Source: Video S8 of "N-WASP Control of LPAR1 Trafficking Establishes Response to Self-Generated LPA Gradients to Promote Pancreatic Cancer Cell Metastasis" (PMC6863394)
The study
The authors delete N-WASP, a protein that promotes branched actin assembly through Arp2/3, in a mouse model of pancreatic ductal adenocarcinoma and in cell lines from its tumours, and test its part in migration, invasion and receptor signalling.

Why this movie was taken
It is a circular invasion assay. Cells are plated around an insert; the insert is removed, Matrigel is set over the dish and complete medium added. Each panel starts with the cell layer at left and the cell-free, Matrigel-filled area at right. Greyscale transmitted-light images; no fluorescent marker is shown. Left column, top to bottom: KPC (N-WASP present), 15N (N-WASP-null tumour line rescued with GFP-N-WASP), 15G (same null line with GFP only). Middle: 35G (GFP only), 35N (rescue), from a second null tumour. Right: KPC CRISPR control, KPC CRISPR N-WASP. Lower middle and right are empty; the left column is black by the last frame. The right-hand clock runs 00:00:00 to 00:16:00, apparently 16 h (about 10 min per frame); the middle clock ends at 00:01:36 and seems miscalibrated. Scale bars probably 200 µm (from the matching figure).

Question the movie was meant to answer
Does the presence or absence of N-WASP affect how these cells move into Matrigel, and if so how?

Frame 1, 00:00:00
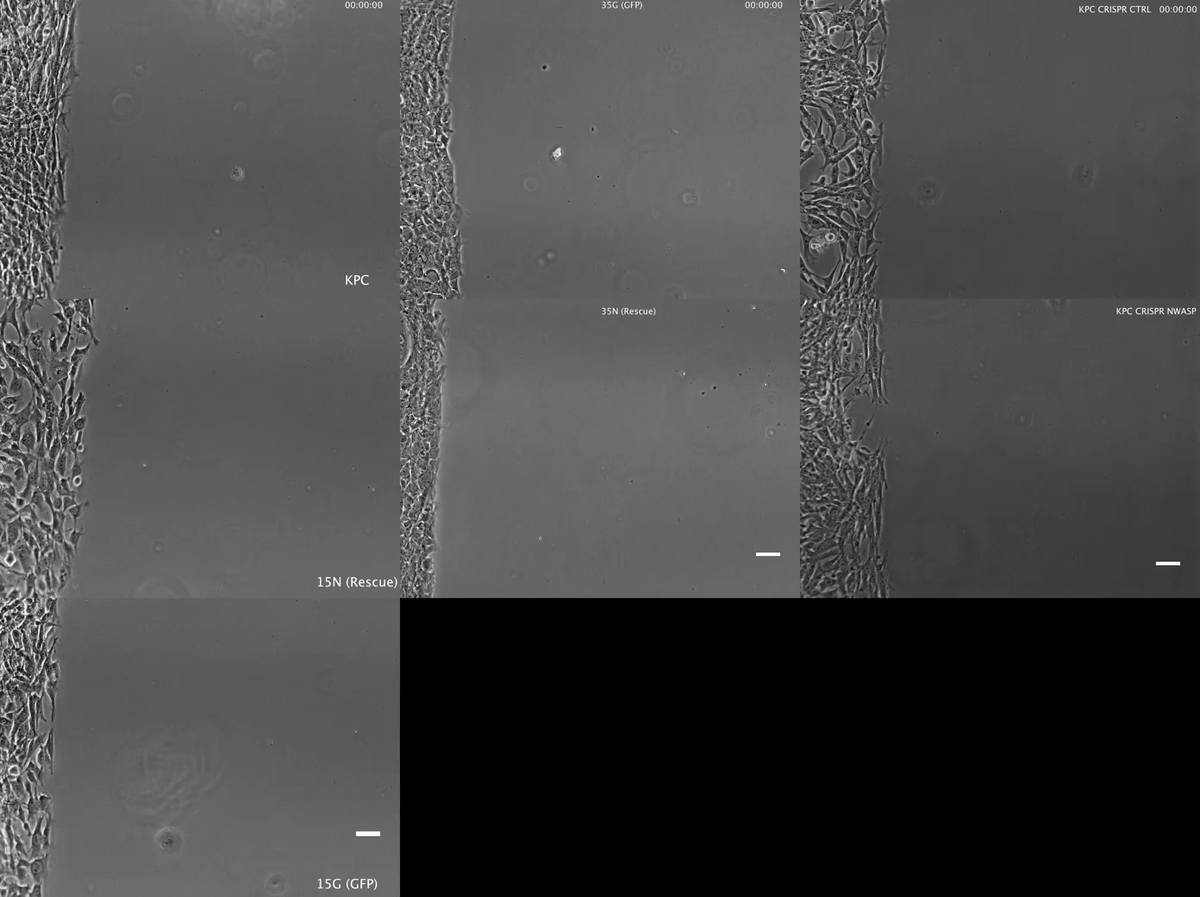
These pancreatic tumour cells are poised to invade, but none has yet entered the matrix. Each sheet ends in a nearly straight margin where the insert stood, facing cell-free Matrigel, a gel rich in laminin and collagen IV. To advance, a cell must push out an actin-driven protrusion, grip the matrix through integrins, pull its body forward with actomyosin, and squeeze through or degrade the gel. Arp2/3 builds the branched actin behind such protrusions. N-WASP, typically activated by Cdc42 and PIP2, is one of its activators; WAVE is another and drives lamellipodia on flat surfaces, so cells without N-WASP need not be immobile. The test is whether losing N-WASP changes how far, how fast or in what form cells enter the gel, and whether GFP-N-WASP restores it.

At the start, the lines already differ in packing. KPC cells are spindle-shaped and many lie along the margin, probably aligned by the insert wall; both 35 lines form compact sheets of small cells. The 15N and CRISPR control layers contain gaps, and the CRISPR N-WASP margin has a notch. Such differences in density and cohesion could affect invasion independently of N-WASP, so the matched pairs matter most: 15N with 15G, 35N with 35G, and the two CRISPR lines.

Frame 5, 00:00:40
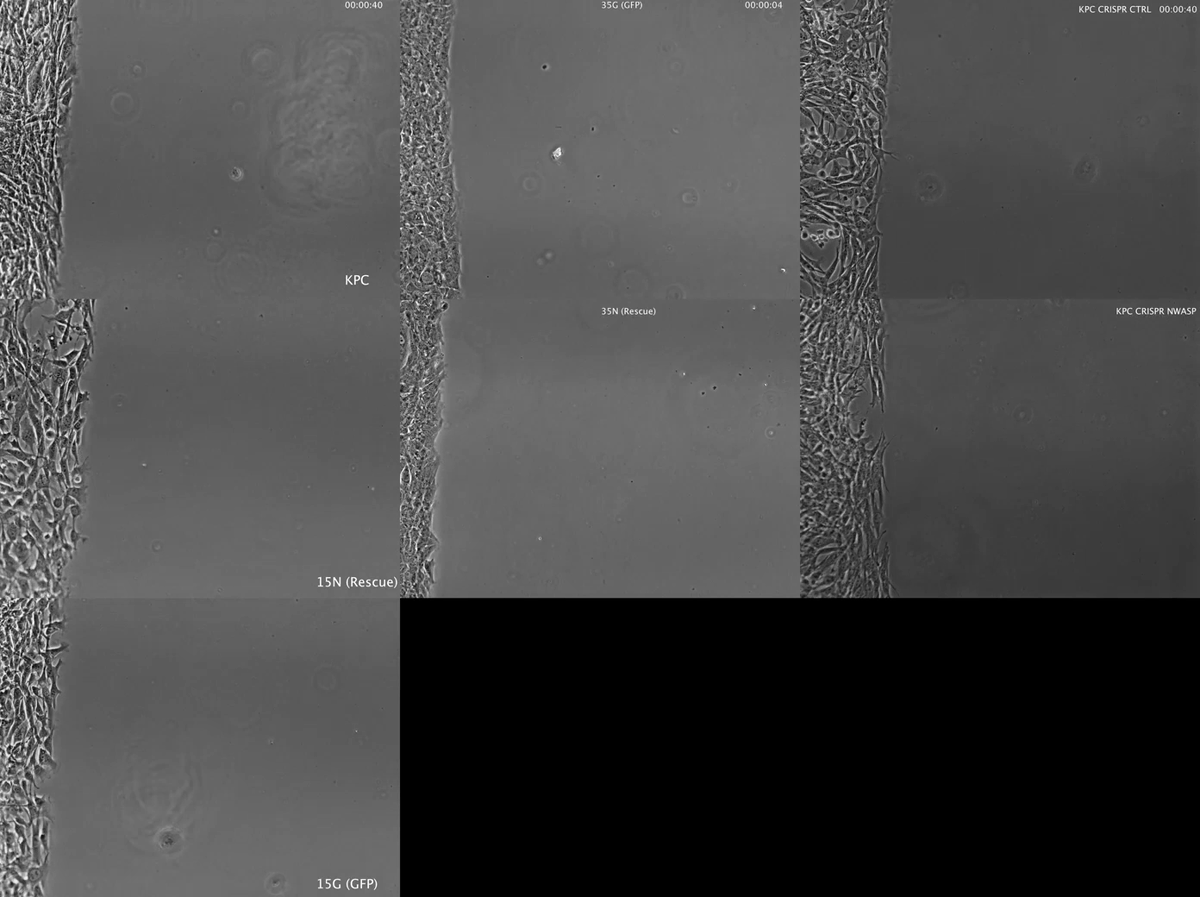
In the first 40 minutes the tumour cells rearrange within their own layers, but no front has moved into the Matrigel. Cells spread and slide over the dish into free space: the gaps in the CRISPR control layer shrink and fill with elongated cells, many 15N gaps narrow, and the notch in the CRISPR N-WASP margin partly closes. Crawling of this kind probably relies on lamellipodia, which WAVE can supply, so movement on both sides of the CRISPR pair fits the idea that N-WASP is not needed for flat spreading.

At the gel boundary, activity is limited to short projections. A thin one extends from the CRISPR control margin, and a few cells at the 15G edge poke slightly outward, while the 35N edge becomes a little less even. Cells are probably still building adhesions to the matrix and opening a path through it. Small tips in both N-WASP-positive and null lines do not yet separate the genotypes.

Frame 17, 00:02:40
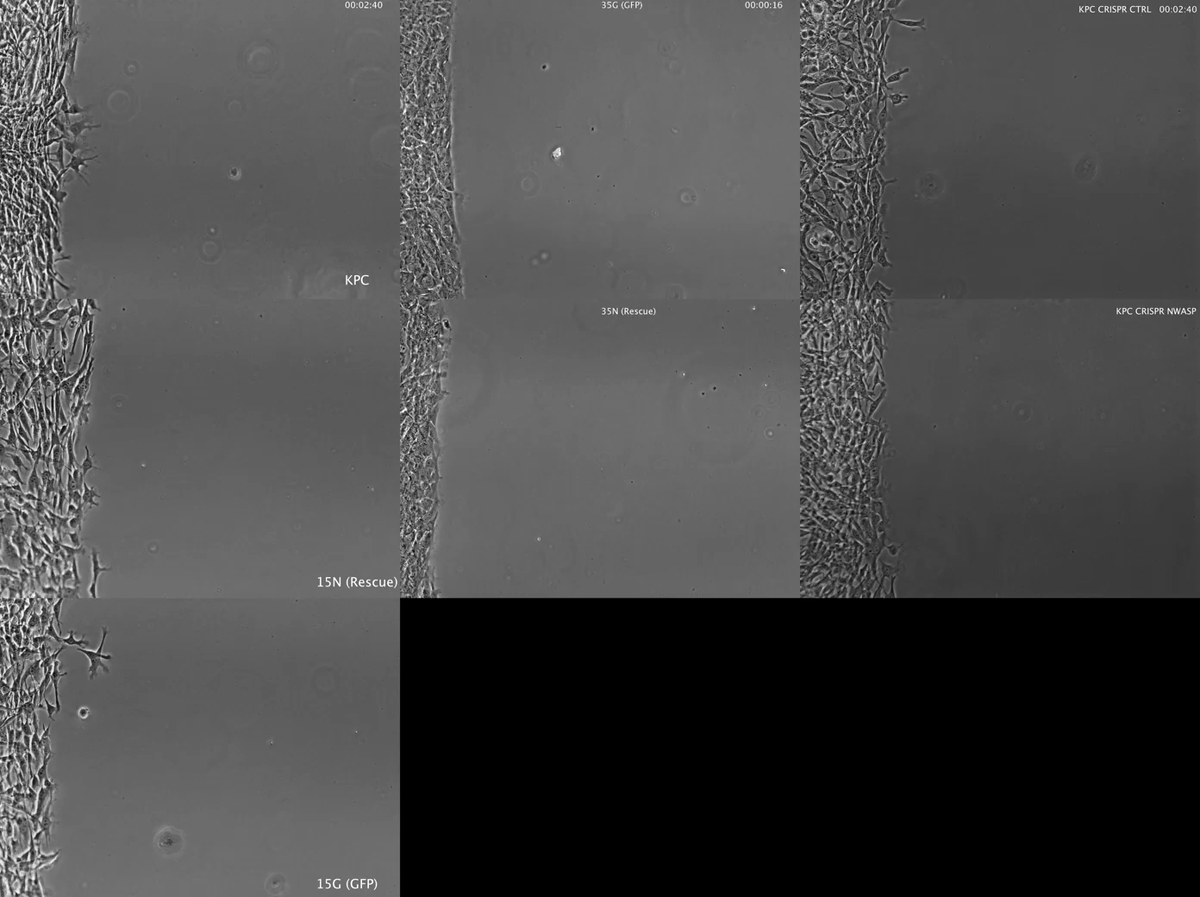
Invasion begins within the first two to three hours, led by single cells or small clusters while the fronts behind them stay put. KPC cells that lay along the margin turn outward: at about 1 h 40 min they show only low, fan-like fronts, and by 2 h 40 min these have become pointed, branching processes. CRISPR control cells extend similar arms, while 15N shows shorter spikes and an outward-pointing cell. The arms probably combine actin-driven extension with integrin grip on the matrix, before the bulkier cell body follows.

The CRISPR N-WASP cells have nearly closed their notch, so they crawl well over the dish, yet their margin stays almost flat apart from an isolated cell or two. That hints at a defect specific to entering matrix. However, the first cells to leave any sheet are null 15G. One emerges as a straight rod with a flared tip by about 1 h 20 min, forks into several arms and detaches by about 2 h 30 min; a second rounds up and lies free beside it. N-WASP is therefore not strictly required for entry or release, perhaps because WAVE or formins build the protrusions. Both 35 sheets remain essentially closed, so rescue has no clear effect there yet.

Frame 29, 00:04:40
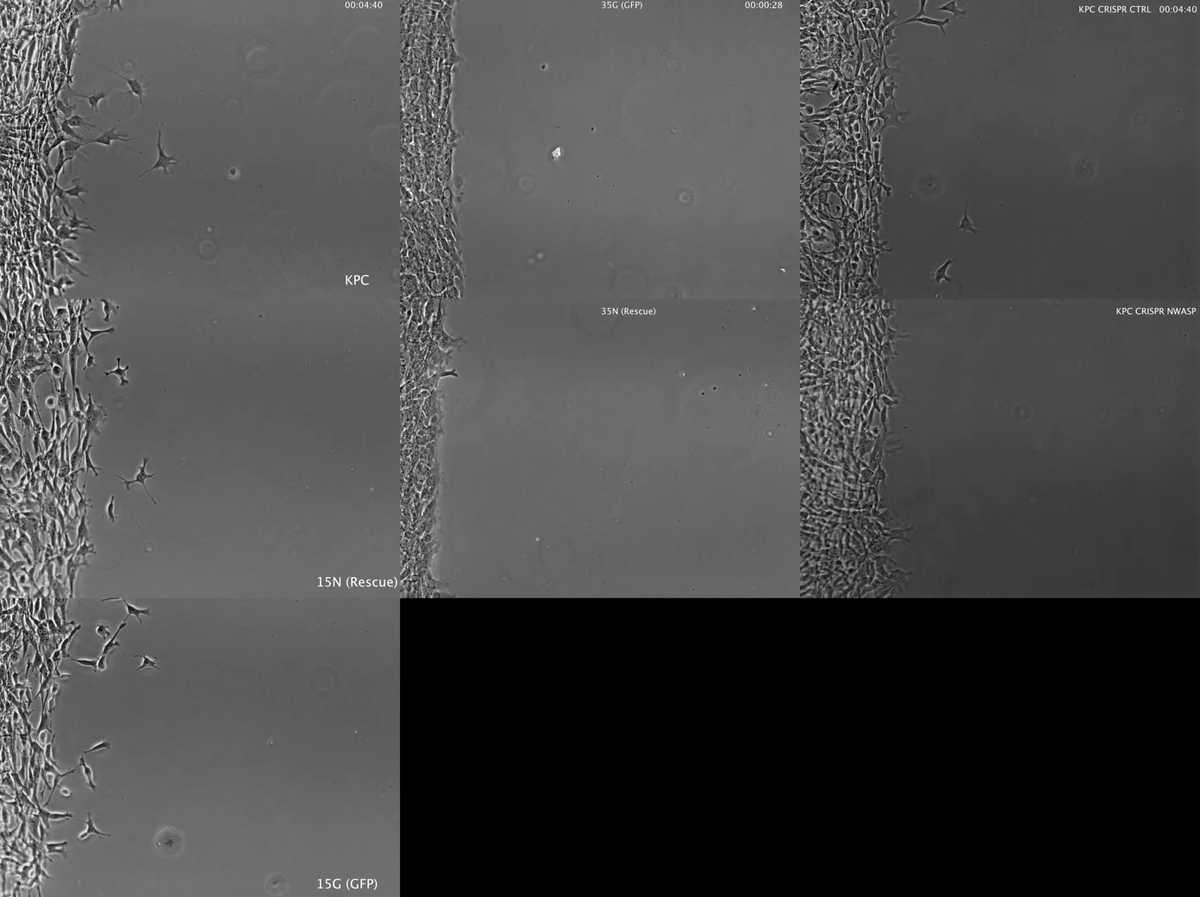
Escape, which began in null 15G, now spreads: individual tumour cells pull free of their sheets and travel through the matrix alone. The first CRISPR control cells are free by about 3 h 20 min, and KPC leaders, at first in single file with followers, come free after 4 h; both now lie well beyond the margin as star-shaped cells with long, thin processes. Their fronts barely advance, so individual dispersal, not sheet movement, carries invasion. One 15N cell leaves tapered, then swings its long process round and branches, as if testing several directions. Another rounds up at the 15N margin and becomes two bodies by 4 h, probably a division.

The CRISPR N-WASP margin grows more short spikes but releases no clearly separate cell, so here the shortfall looks later than protrusion, perhaps in gripping the gel or pulling the body through. Null 15G argues against a general block: several cells have escaped, at least as far as in rescued 15N. One rounds up ahead of a stretched neighbour, then spreads again, so these null cells can rebuild protrusions inside the matrix. 35N cells begin to poke out while 35G stays nearly flat, a small difference favouring rescue.

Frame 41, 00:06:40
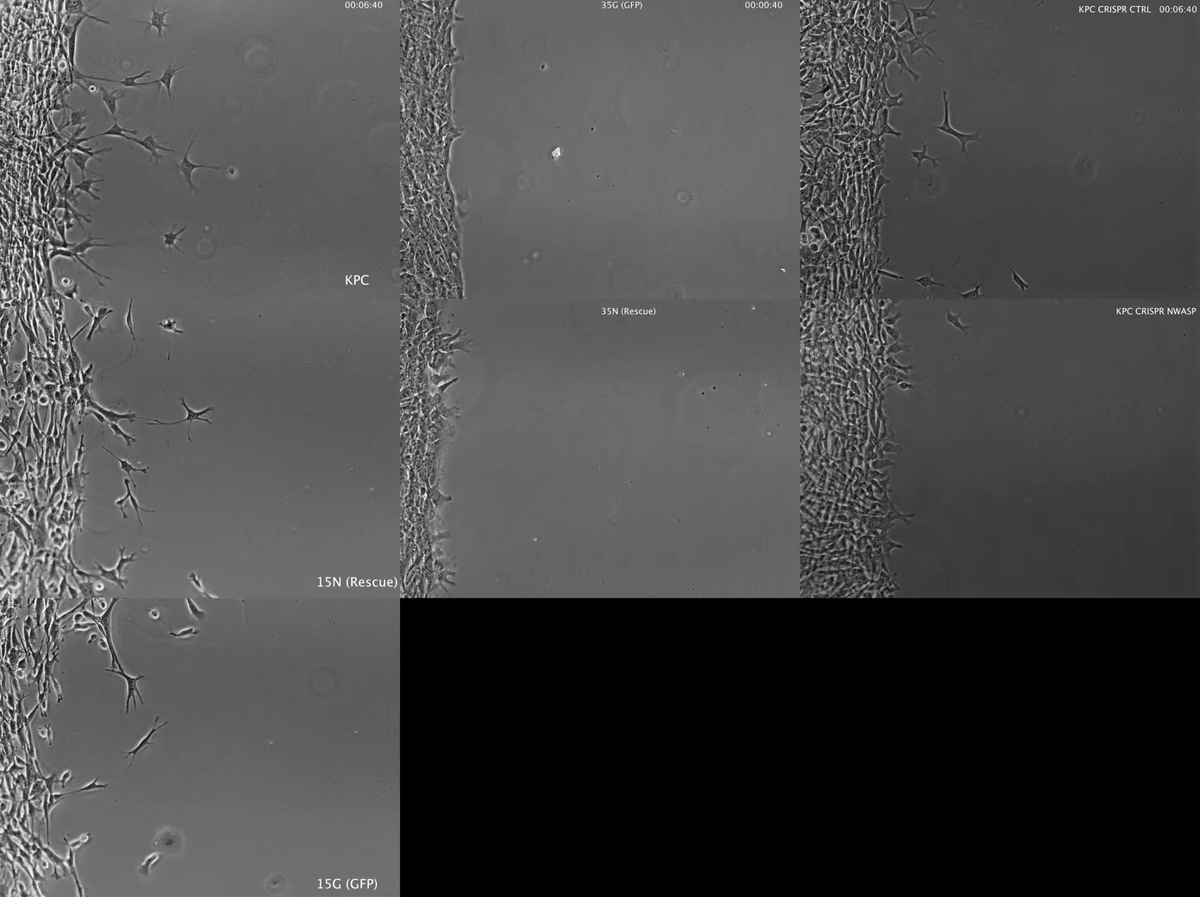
Escape continues, and some cells now follow one another. KPC cells line up behind leaders, some joined end to end by thin processes, and a strand of 15N cells extends from the sheet toward a star-shaped cell that trails a long tail. Followers may be using tracks the leaders opened, or adhering to them; still images cannot tell. That 15N leader first stretches, briefly touching a neighbour end to end, then becomes a star again, turns outward and more than doubles its distance from the margin. The sequence fits extension, grip, and retraction of the rear.

N-WASP loss still gives different results by line. The CRISPR N-WASP sheet releases its first clearly separate cell at about 5 h 40 min, more than two hours after its control, so escape is rarer or slower rather than blocked. Once free, this cell moves outward steadily. The control has several free cells, one with a very long arm. Null 15G cells keep pace with 15N in escaping, often as slender rods, though some branch and some round up, perhaps to divide or because grip is lost. 35N now sends clusters of branching spikes into the gel while 35G stays nearly flat, strengthening the case for rescue in that pair.

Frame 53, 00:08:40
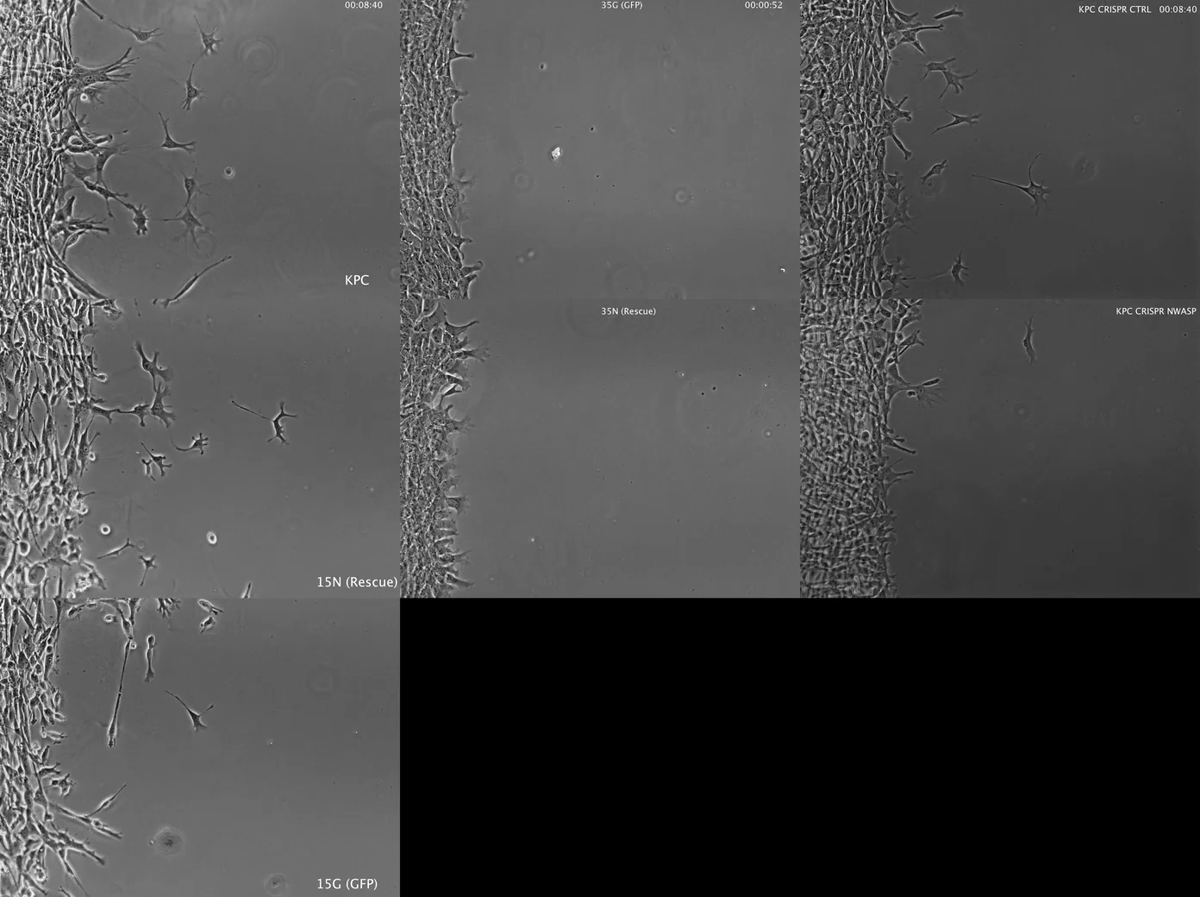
Free cells now sustain their travel. The 15N leader loses its old tail, shortens into a crescent, then pushes out a forked front and draws out a new thin tail well ahead of its former position. That sequence fits front grip, actomyosin contraction and slow rear release. A branched group follows, still linked to its sheet. A CRISPR control star advances similarly, trailing long processes.

The lone CRISPR N-WASP cell also moves deeper, over a distance comparable to that control cell, while its sheet still mostly makes spikes. In that line the loss may limit leaving the sheet more than moving once free, though this rests on one cell.

Null 15G cells leave too, but convert extension into advance less well than 15N. Their upper strand lengthens along the margin until its tip cell snaps off as a free star, and the stump recoils and rounds up. A free rod changes shape repeatedly and ends deeper in the gel, having gained roughly 60% of the 15N leader's distance. Other cells extend straight arms with little outward gain. 35G now begins to spike, so its lag behind 35N is partly delay.

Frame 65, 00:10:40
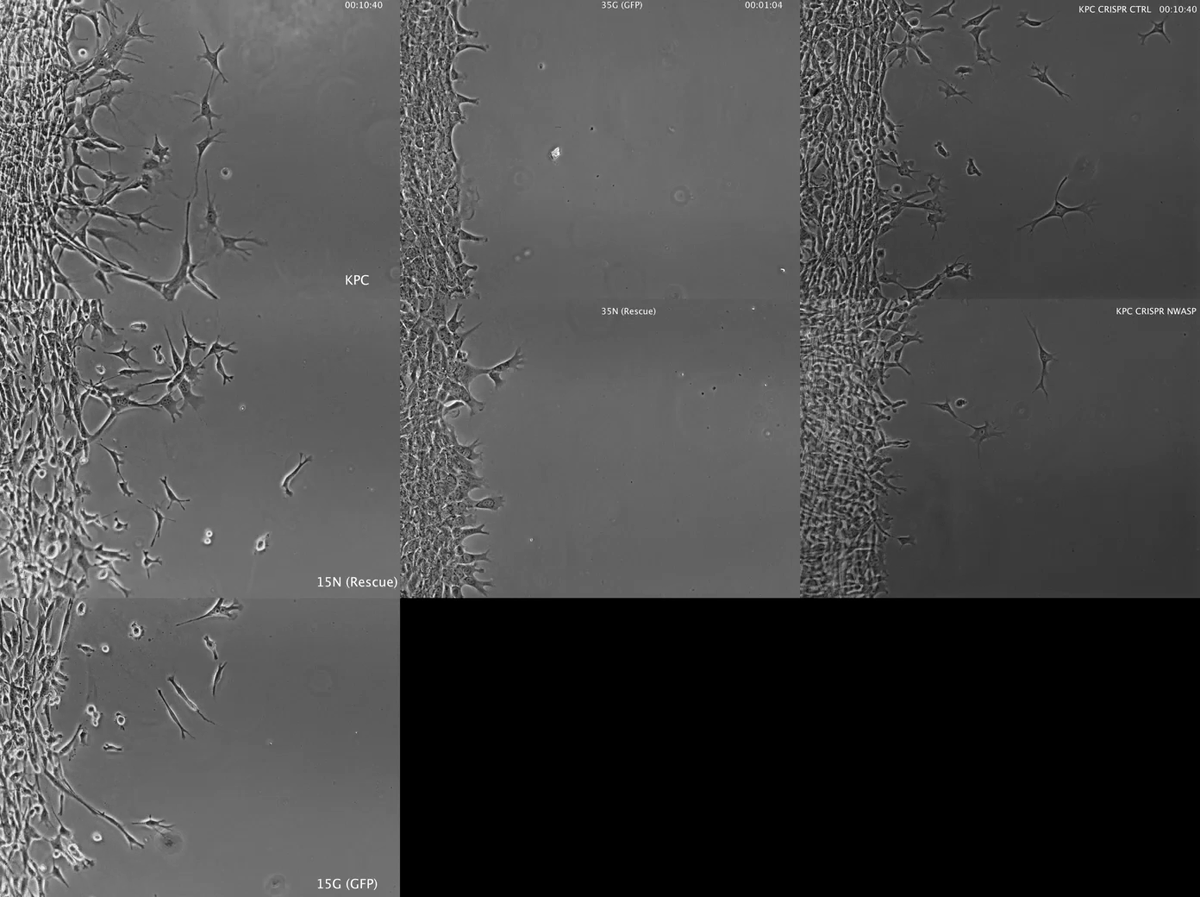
Invasion now splits between free cells and cells that stay joined. In 15N the strand thickens into an arch of connected, branching cells still anchored to the sheet, and KPC cells form similar end-to-end links. Continued adhesion, or paths opened by leaders, probably brings followers in. The 15N leader bends and restretches but gains little ground, so it has returned to probing. A round 15N cell becomes two bodies that stay round side by side, probably a mitosis with slow re-spreading.

CRISPR control cells keep dispersing, and more now lie deep in the gel. The CRISPR N-WASP sheet releases a small group: a broad, spiky cell, a tapered follower joined to it by a thin process, and small compact cells beside them. So linked movement does not require N-WASP. Its first escapee stretches along the margin and barely advances, but the deepest control star gains just as little, so this pause is no evidence of a travel defect.

Null 15G cells mostly cycle between branched shapes, slender, often paired rods and round bodies, with modest outward gain. One attached strand pushes farther out, and a large, many-armed cell that seems to hold two nuclei advances more than the 15N leader does. Advance is uneven rather than absent. 35N now drives a branched cluster well into the gel, while 35G makes only short spikes, widening that pair's difference in the direction expected if N-WASP supports invasion.

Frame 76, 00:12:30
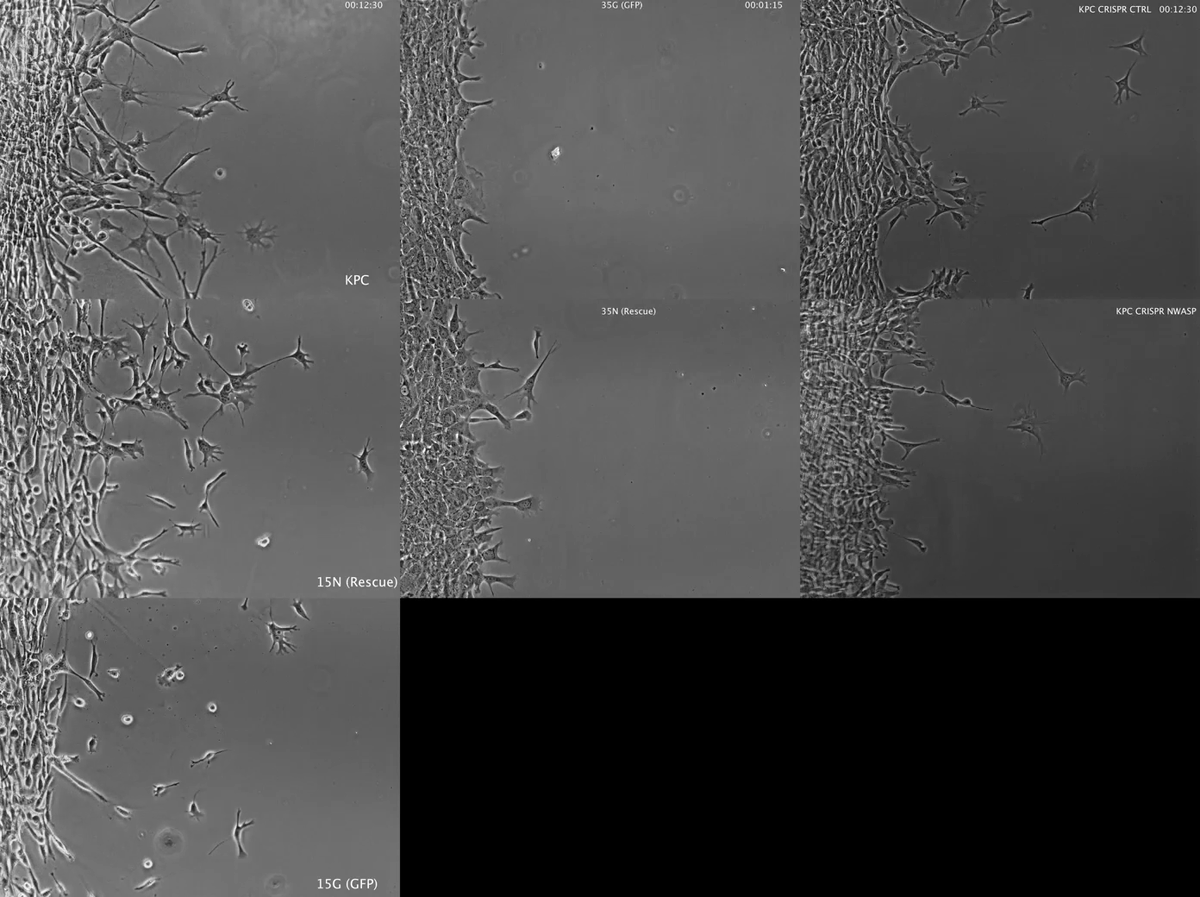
Invasion now broadens: more cells leave the sheets, and followers thicken the routes behind them. In 35N the branched cluster breaks up at about 11 h, and its leading cells separate and stretch alone in the gel, that line's first clear escape. A broad-fronted cell also pushes out from the middle of the sheet, still attached by its rear. 35G still only makes spikes, plus one wide, thin sheet-like edge, so there the missing step is release rather than protrusion.

The 15N leader resumes travel, going from forked star with a tail to stretched bar to compact spiky cell farther out, another cycle of grip and rear release. A second connected group pushes from its sheet. In 15G the paired rods shorten and many cells are round. Some stay round and nearly still for an hour or more and one blebs throughout, which suggests lost grip or dying as well as division. The longest strand shortens after its tip cell separates. Yet the many-armed null cell advances about as far as the 15N leader.

CRISPR control cells send out a joined tongue; their deep cell stretches, then recoils with little gain. Both free CRISPR N-WASP cells move outward, one of them farther than that control cell, and another leaves on a thin tether. This supports reduced or delayed escape rather than slow travel.

